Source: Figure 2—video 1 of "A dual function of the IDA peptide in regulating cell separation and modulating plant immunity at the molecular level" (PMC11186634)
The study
The authors work on Arabidopsis thaliana and the peptide IDA, known for its role in floral organ shedding. They apply a synthetic 12-amino-acid form, mIDA, to roots and flowers and follow cell signals and defence-related responses.

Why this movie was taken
To follow cytosolic calcium in the floral abscission zone (AZ), where floral organs detach. The flower (position 6 by the caption; Methods say 7) is wild type expressing R-GECO1, a cytosolic calcium sensor that brightens when calcium rises. Single panel, confocal, false colour: black/blue low, through cyan, yellow and red to white high. The caption calls it normalised fluorescence (∆F/F). The printed label gives seconds and the solution: "Medium" at 0 sec, "1mM eATP" at 4620 sec. The caption's treatment is 1 µM mIDA; eATP is added last as a sensor control. The mIDA label is not in the two frames checked. Frame interval is unsure (5 s in caption, 10 s in Methods). No scale bar seen.

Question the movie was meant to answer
Does the calcium signal in the AZ change after mIDA is added, and if so, when and where?

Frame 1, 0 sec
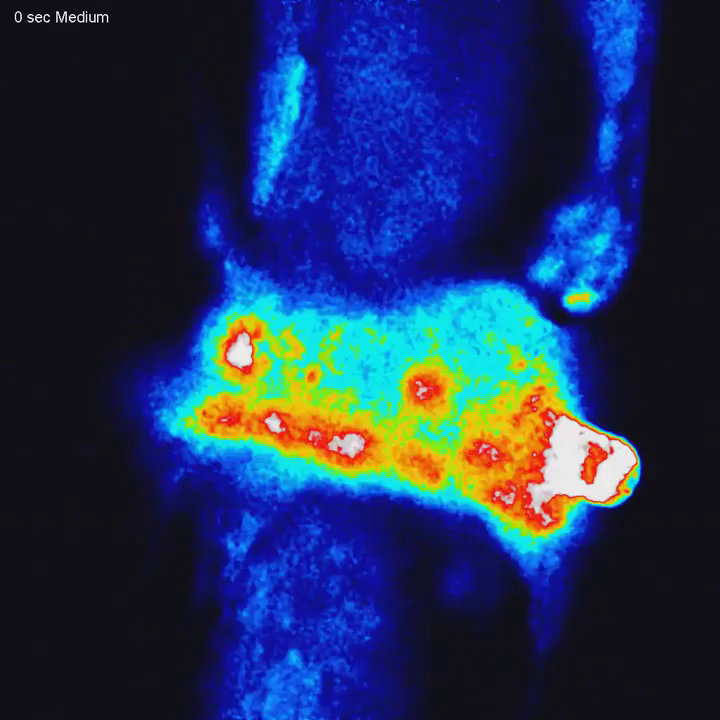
The floral receptacle is where sepals, petals and stamens join the flower, and the abscission zone (AZ) is the few layers of small cells at each organ base. From other work, AZ cells secrete IDA, which binds the receptor kinases HAE and HSL2 with SERK co-receptors. A MAP kinase cascade then induces wall-loosening enzymes, and the organs drop. Calcium entering the cytosol is a candidate early step, and R-GECO1 should brighten if added mIDA triggers it.

In medium alone, before any peptide, the receptacle and AZ region already give a much stronger R-GECO1 signal than the pistil above or the pedicel below. The signal is patchy, with hot spots along the lower edge and a near-saturated projection on one flank, probably an organ base or nectary. Beside the pistil, a slender organ, perhaps a stamen filament, ends in a rounded base that looks separate from the receptacle in this view, with one small bright spot at its tip.

This pattern may reflect resting calcium, but small, cytoplasm-rich AZ cells holding more sensor, or handling stress, could also produce it. A single-intensity sensor cannot separate these, so change from this baseline is what will matter, and saturated areas could hide further rises.

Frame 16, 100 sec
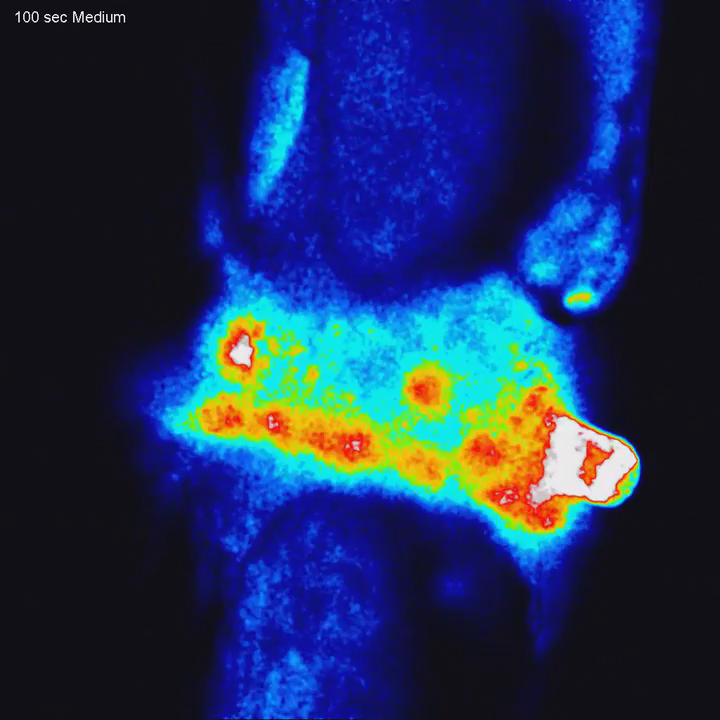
The receptacle and AZ are settling slowly in medium alone, with no calcium burst or travelling wave. R-GECO1 signal drifts down by a small amount over the 100 s. The brightest cores along the lower edge and in the central hot spot shrink, and the upper receptacle and pistil base also dim slightly. Most of the flank projection stays saturated, so only its dimmer core could show a fall, and that core hardly changes.

Cells may be pumping calcium back out of the cytosol after the touch and fluid stress of mounting. A decline this gradual and widespread could equally be sensor bleaching, or a small focus shift, since the outlines of the receptacle shoulder and the nearby organ base change a little. The hot spots keep their positions while fading, which fits stable differences between tissues, in sensor content or resting calcium, better than brief spikes in individual cells.

A later mIDA response would therefore have to rise against a gently falling baseline.

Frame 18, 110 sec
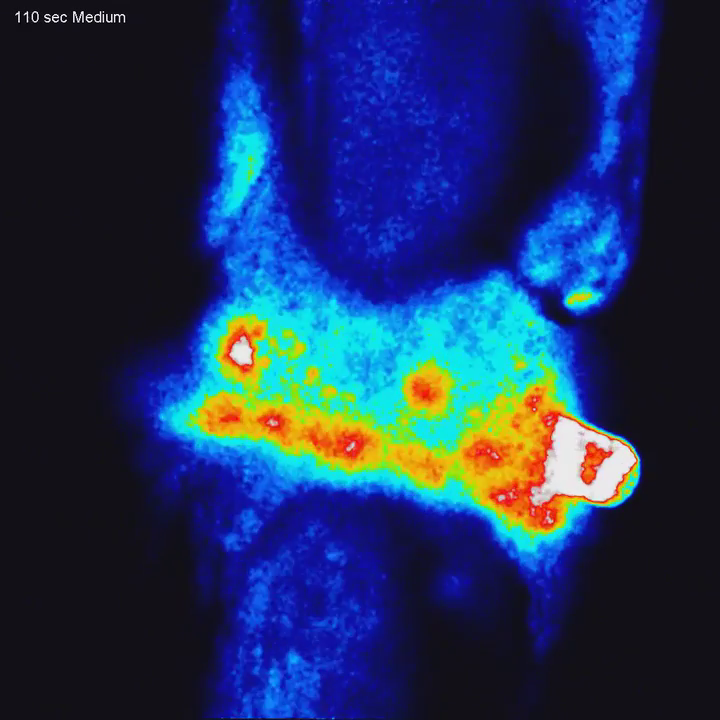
A slender organ on the flank opposite the saturated projection, probably a stamen filament, shifts abruptly outward from the pistil within 10 s, while the receptacle cells show no matching calcium response. Its lower part now runs down into the receptacle shoulder as a continuous tapered stalk, suggesting that it is still attached at its AZ.

The shift is probably passive, from fluid movement or release of a trapped organ, since the pistil and receptacle stay in place. The stalk's stronger R-GECO1 signal, and the small bright streak above it, most likely come from tissue moving into the focal plane. A local touch-induced calcium rise at the bending base is possible, but one frame cannot separate the two.

The hot spots in the receptacle and along its lower edge keep their positions and nearly the same intensity, so no calcium wave has spread from the moved organ so far. Signal near this base now needs a new baseline before any mIDA response is judged there.

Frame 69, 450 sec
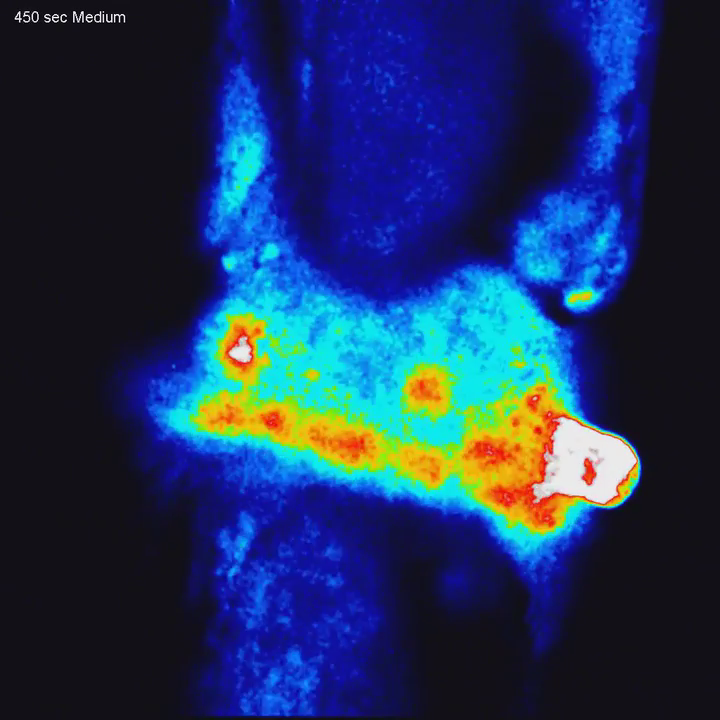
The receptacle and AZ remain near their resting state, with no calcium wave almost six minutes after the stamen-like organ moved. This makes a delayed, spreading touch response unlikely. R-GECO1 hot spots along the lower edge hold their positions and fade only slightly, so medium alone still gives a gently falling baseline.

Late in the interval, two small spots brighten on either side of the stalk base, near its junction with the receptacle. A few cells at or near the filament AZ may be raising calcium spontaneously or after bending. However, faint streaks beside the pistil and in the upper pedicel also appear, and the receptacle shoulder changes outline, so slow tissue movement through the focal plane is at least as likely.

The flank projection's dimmer core shrinks late on, suggesting a local rise in calcium or a focus change. Because no peptide is labelled yet, neither local change can be credited to mIDA.

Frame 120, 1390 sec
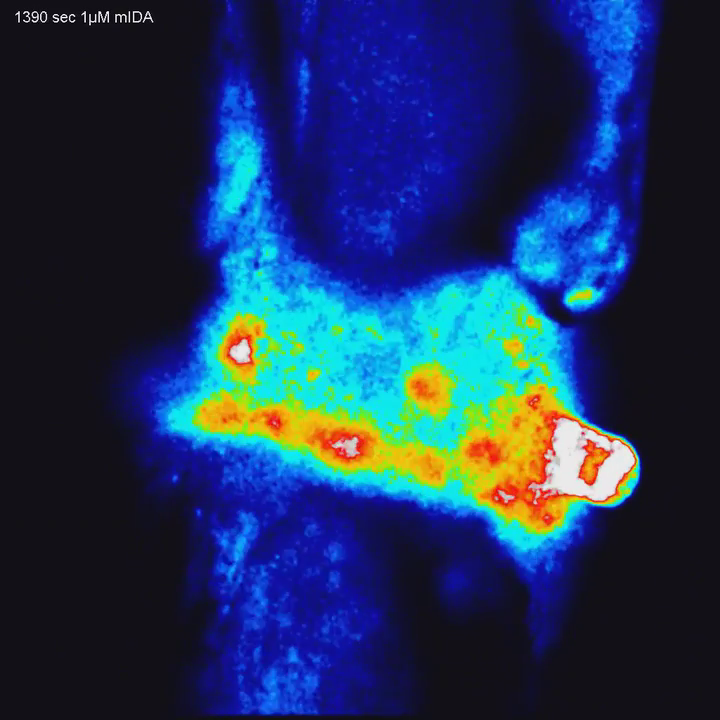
A few patches of receptacle and AZ cells raise cytosolic calcium under mIDA, while most of the tissue stays near baseline, so this is at most an early, local response. R-GECO1 in the middle hot spot on the lower edge reaches saturation by about 1240-1300 sec and is already retreating by 1390 sec, while small spots rise slowly on the shoulder above the flank projection. The middle rise begins at about 550 sec, still in medium, so mIDA may be amplifying it rather than starting it.

If peptide is the cause, HAE/HSL2 signalling probably opens calcium channels, with the patchiness reflecting receptor levels or uneven peptide entry. Touch from adding solution or slow tissue movement could also contribute. The printed clock steps from 590 sec in medium to 1190 sec in mIDA on a single image, yet the tissue and its signal run on without a break. The step is therefore probably a labelling offset, and this frame is about 200 s after the switch.

The projection's dimmer core has widened since before the switch, so its earlier shrinkage was not a lasting calcium rise. The spots at the filament base show no sustained increase.

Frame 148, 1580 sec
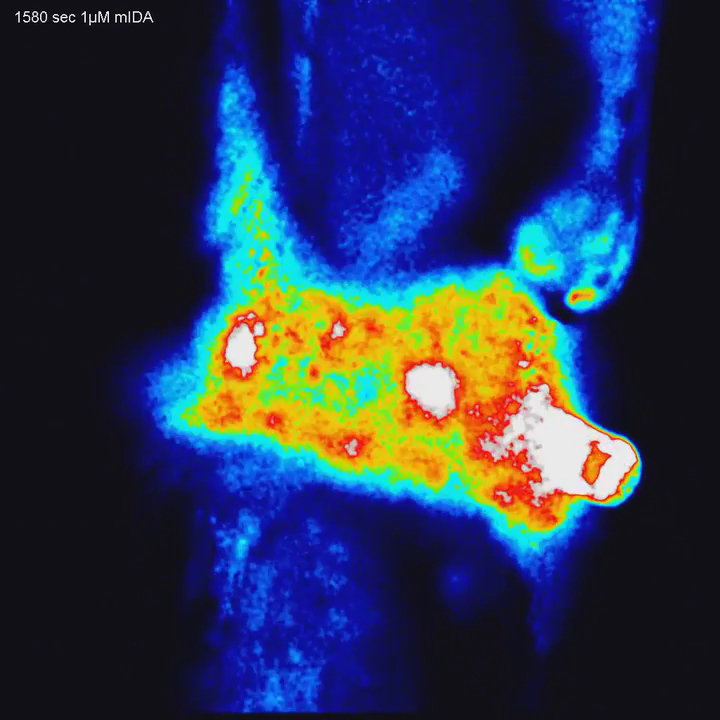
Receptacle and AZ cells now carry a calcium wave, the first large response under mIDA. It begins between 1420 and 1450 sec on the shoulder above the flank projection, where small spots had appeared earlier, and moves inward behind a sharp front. R-GECO1 rises around the opposite filament base from about 1470-1490 sec, well before that front arrives, so there is probably a second initiation site; from there the rise climbs the lower stalk. By 1580 sec most of the upper and middle receptacle has risen and the central hot spot is saturated. The lower-edge band barely joins in, although most of it is below saturation, so its cells may be less responsive or may lie outside the relay path.

Stable outlines argue against tissue movement, and a start about 230-260 s after mIDA is first labelled makes a direct touch response less likely. The sharp front suggests cell-to-cell relay, perhaps through calcium channels and ROS, though uneven peptide entry could contribute. The shoulder already dims, as if clearing calcium, while tissue by the projection stays saturated.

The pedicel barely responds; a faint pistil streak appears late, and the slender organ's rounded base begins to brighten. The middle lower-edge hot spot fades, so it was probably not the wave's origin.

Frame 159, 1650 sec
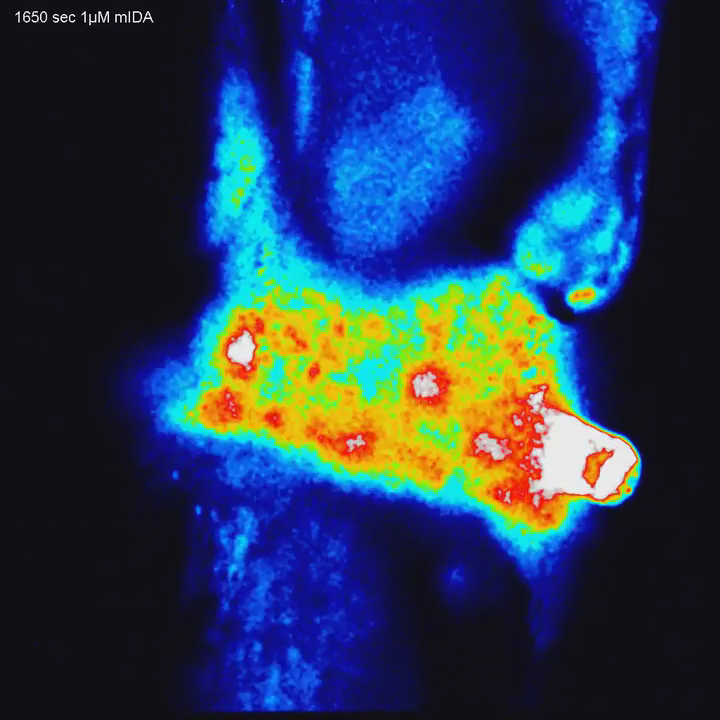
The calcium response now spreads out of the receptacle into the attached organs while the receptacle begins to recover. The faint pistil streak was the start of a second, weaker wave: R-GECO1 peaks in the lower pistil at about 1610 sec, then the signal broadens and moves upward. The pistil outline stays put, so tissue movement is unlikely. A dim gap separates this patch from the receptacle, so the signal may have arrived through cells outside the focal plane, or mIDA may have triggered the pistil directly. Its low level could mean less sensor rather than less calcium.

The filament carries the same outward sequence: its base and lower stalk dim, while the upper stalk peaks only at about 1630 sec. The slender organ's rounded base peaks near 1600 sec. This shared order fits relay from the receptacle outward.

The upper receptacle and central hot spot dim, probably as pumps return calcium to the apoplast and internal stores. The lower-edge band looks bright mainly because it was bright before the wave and barely changed, so it does not show slow recovery; its middle hot spot, which had faded, brightens slightly. A small patch beside the projection stays saturated as its surroundings fall, and the projection itself remains near saturation.

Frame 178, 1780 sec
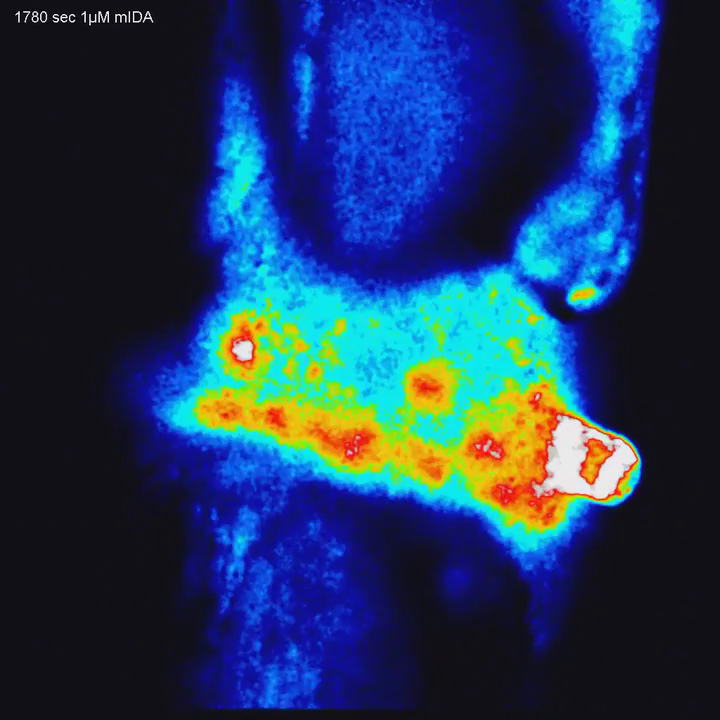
Receptacle cells are clearing the calcium wave, with R-GECO1 falling fastest up to about 1720 sec and then more slowly. The upper receptacle drops most, and the central hot spot loses saturation. As the wave clears, the band along the lower edge stands out again. It was already bright in medium and barely changed during the wave, so this is mainly the resting pattern re-emerging, from more sensor or higher resting calcium. The filament-base hot spot shrinks back to its size in medium. Saturation retreats in the flank projection too, so calcium is probably falling there as well.

The pistil's weaker wave moves upward: the lower end passes its peak first, the middle at about 1650 sec and the upper part near 1730 sec, while the outline holds. The lower end is already fading as the top of the visible pistil stays raised. This directional passage fits relay between cells better than uniform peptide entry.

The slender organ opposite the stalk shows the same order: its rounded base dims while the middle and then the upper part brighten. Its edges do not shift, so a calcium rise travelling out along the organ is more likely than movement. The pedicel remains quiet.

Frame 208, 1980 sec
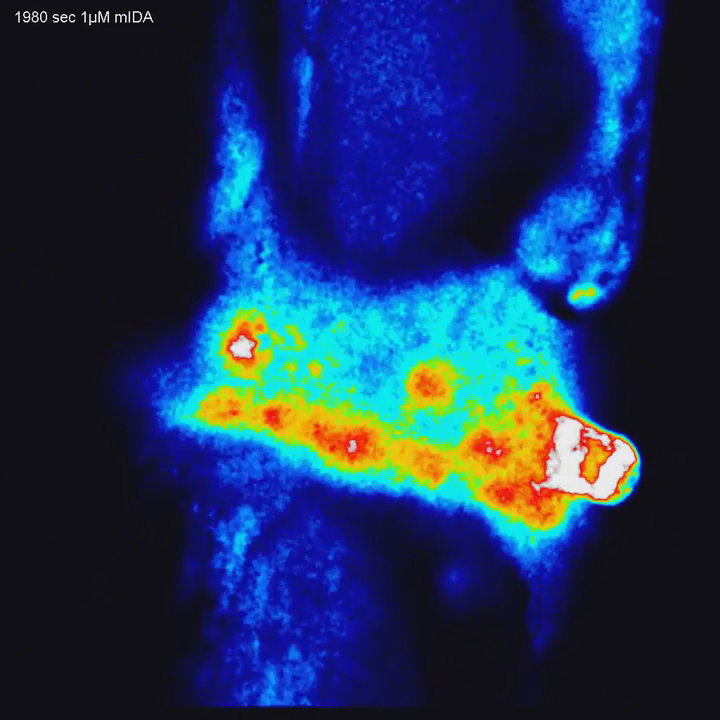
The receptacle and pistil are completing recovery from the wave that followed mIDA, and no second wave starts in these 200 s. R-GECO1 falls slowly across the upper receptacle, where scattered bright spots near the filament base fade. The pistil dims more completely, losing most of its signal by about 1910 sec and keeping only a faint trace higher up, so its calcium rise was transient. Pumps and exchangers are probably finishing removal of cytosolic calcium, with some bleaching possible.

The filament-base hot spot stops shrinking and holds about the size it had in medium, so its remaining brightness probably reflects resting calcium or sensor content rather than renewed entry. The lower-edge band persists with smaller peaks, and saturation retreats further in the flank projection, below its level in medium, so bleaching or drift may add to the decline there.

The slender organ opposite reaches its peak in the upper part at about 1850-1860 sec and is dimming by 1980 sec. Its calcium rise is therefore a transient that arrived roughly 250 s after its base peaked, the slowest leg of the outward spread.

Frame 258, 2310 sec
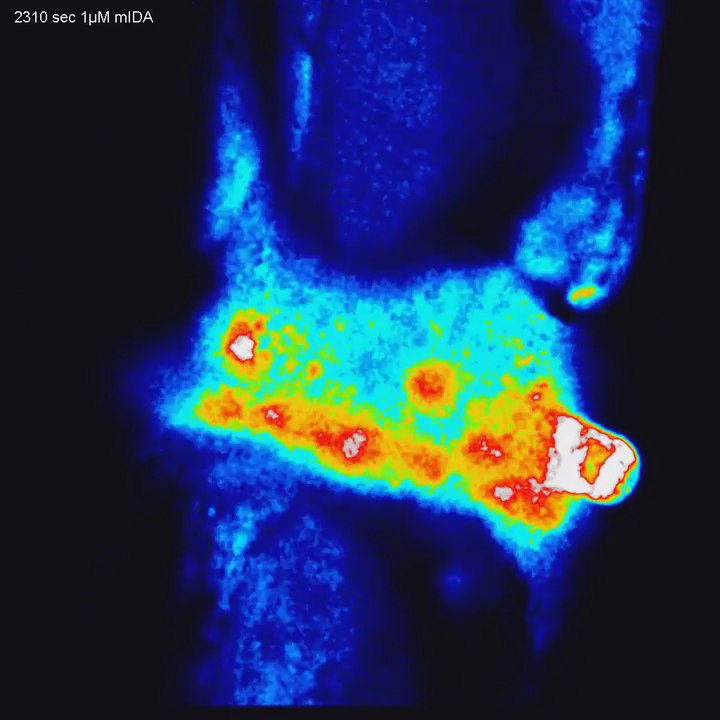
A patch of lower-edge cells beside the flank projection's base fires a sudden calcium flash: R-GECO1 goes from its usual level at 2220 sec to saturation by 2230 sec, then fades, with only a small bright core left by 2260-2310 sec. The flash stays local, so these cells can release or admit calcium without starting a wave. Its speed and steady outlines argue against movement. Continued mIDA signalling may have triggered it, but a spontaneous or stress-related spike is equally possible in one flower.

More slowly, the middle lower-edge hot spot regains saturation, the central hot spot strengthens slightly, and the upper receptacle begins to creep up after its decline. No second wave crosses it. These cells may be admitting calcium again under continued mIDA signalling, perhaps where receptors or sensor are most abundant. Bleaching cannot explain a rise, but slight focus drift could contribute. The hot spots also predate the peptide, so resting differences still shape the pattern.

Saturation in the projection stops retreating. The filament-base core changes little, giving no support for a progressive rise there. The pistil remains low.

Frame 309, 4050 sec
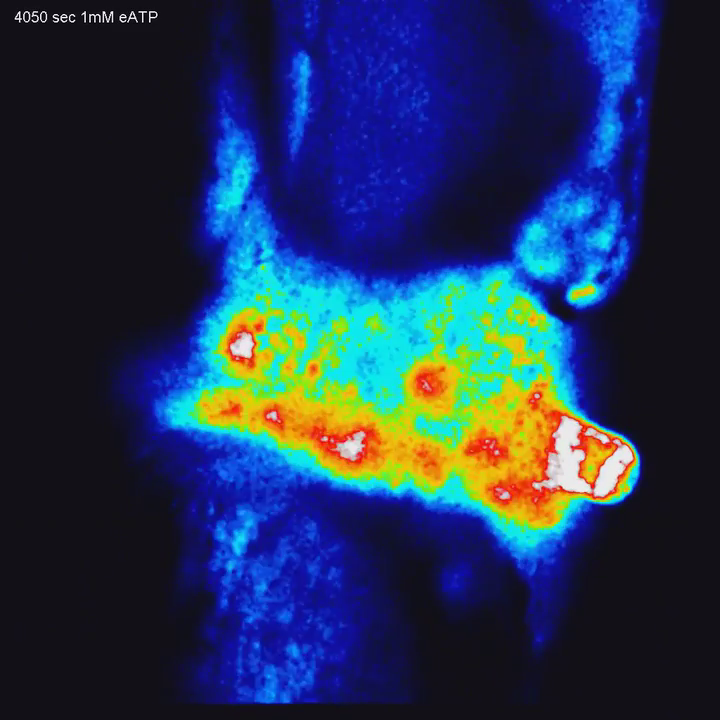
Receptacle and AZ cells hold a mildly raised calcium plateau late in mIDA and show no clear response yet to extracellular ATP (eATP), which is labelled from 3990 sec. Before the switch, R-GECO1 creeps up across the receptacle, most clearly in patches on the shoulder above the flank projection and beside the filament base. With no moving front, this fits weak, local calcium entry under continued mIDA better than a second wave, though slow focus drift is possible. The middle lower-edge hot spot strengthens, but the projection's dimmer core widens again, so the rise is not uniform.

The lower pedicel gives a brief calcium flash at about 2520-2540 sec, brightening within one image and gone by about 2560 sec. It does not reach the receptacle, so it is probably a separate, local event.

The printed clock steps from 2580 sec to 3990 sec between neighbouring images, but the tissue runs on unchanged, so this is probably another labelling offset and no transient is missing. This frame is then about a minute after the switch. In Arabidopsis leaves and roots, eATP raises calcium largely through the receptor P2K1 (DORN1) [PMC6943698]. Here, slow penetration may delay it, as may have happened with mIDA. The pistil stays quiet, so the sensor control is still pending.

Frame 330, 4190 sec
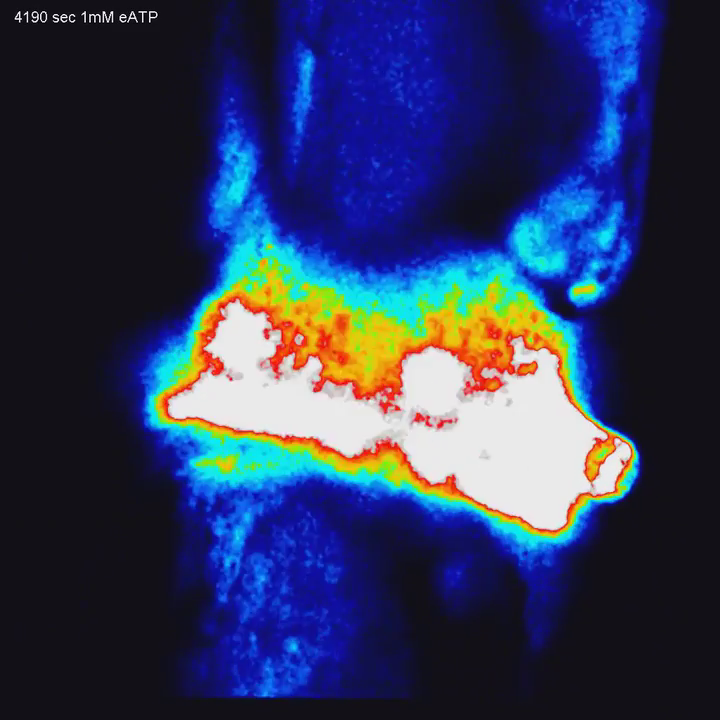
Receptacle and AZ cells now give a strong calcium wave under eATP, so the sensor control works: the tissue can still respond and R-GECO1 is not exhausted. After little change until 4110 sec, calcium rises around the filament base by 4120 sec, about 130 s after eATP is first labelled. By 4130-4140 sec separate sites have appeared at the nearby edge tip and on the shoulder above the flank projection. The two sides spread inward and meet along the lower edge by 4190 sec.

In the mIDA wave the shoulder led, so the starting site is not fixed. The lower-edge band, which barely rose under mIDA, now saturates along its length, so its cells were able to raise calcium but were not recruited then. P2K1 signalling probably opens calcium channels, with cell-to-cell relay, though uneven eATP entry could also stagger the sites. The saturated area is about four times that under mIDA, but saturation hides the true peaks, and earlier mIDA could have primed the cells.

Around the filament base, saturation already retreats after 4170 sec, suggesting calcium removal. A small patch in the uppermost pedicel responds; the pistil has not.

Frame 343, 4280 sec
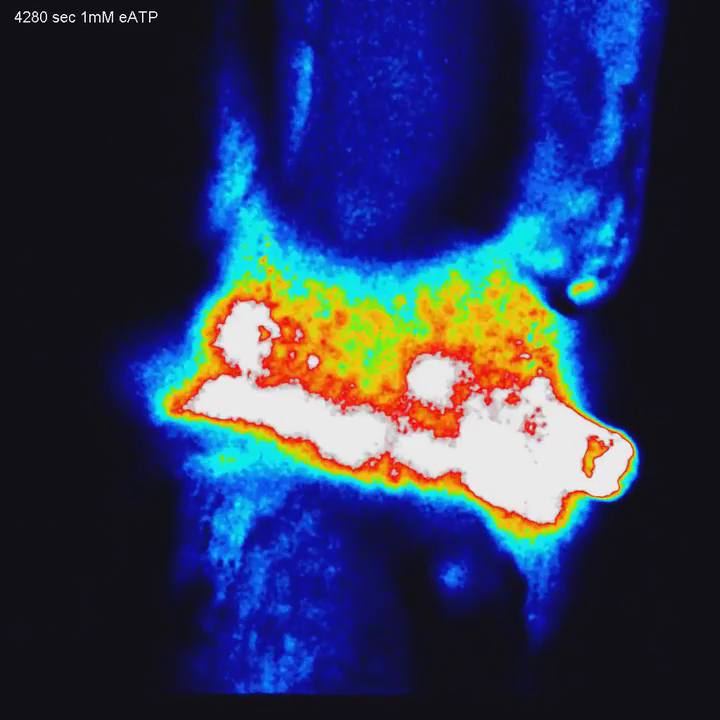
The receptacle passes its eATP peak and begins clearing calcium, first around the filament base and then toward the middle. R-GECO1 saturation shrinks at the filament base, and from about 4240 sec a less saturated gap opens between the central hot spot and the lower-edge band. The lower-edge cells stay saturated longest; here they took part fully in the wave, so slower removal or more sensor could keep them high. The upper-pedicel patch also fades. The flank projection is still rising: its dimmer core shrinks, and its junction with the receptacle saturates, consistent with late arrival of the wave.

Between 4220 and 4240 sec the slender organ's rounded base joins the receptacle shoulder, so the organ may be attached after all, contrary to its earlier separate look. Outlines change there and along the lower edge, which favours tissue or focus drift over calcium spreading into the organ. A very faint patch in the lower pistil by 4280 sec could begin a delayed response, but is too weak to call.

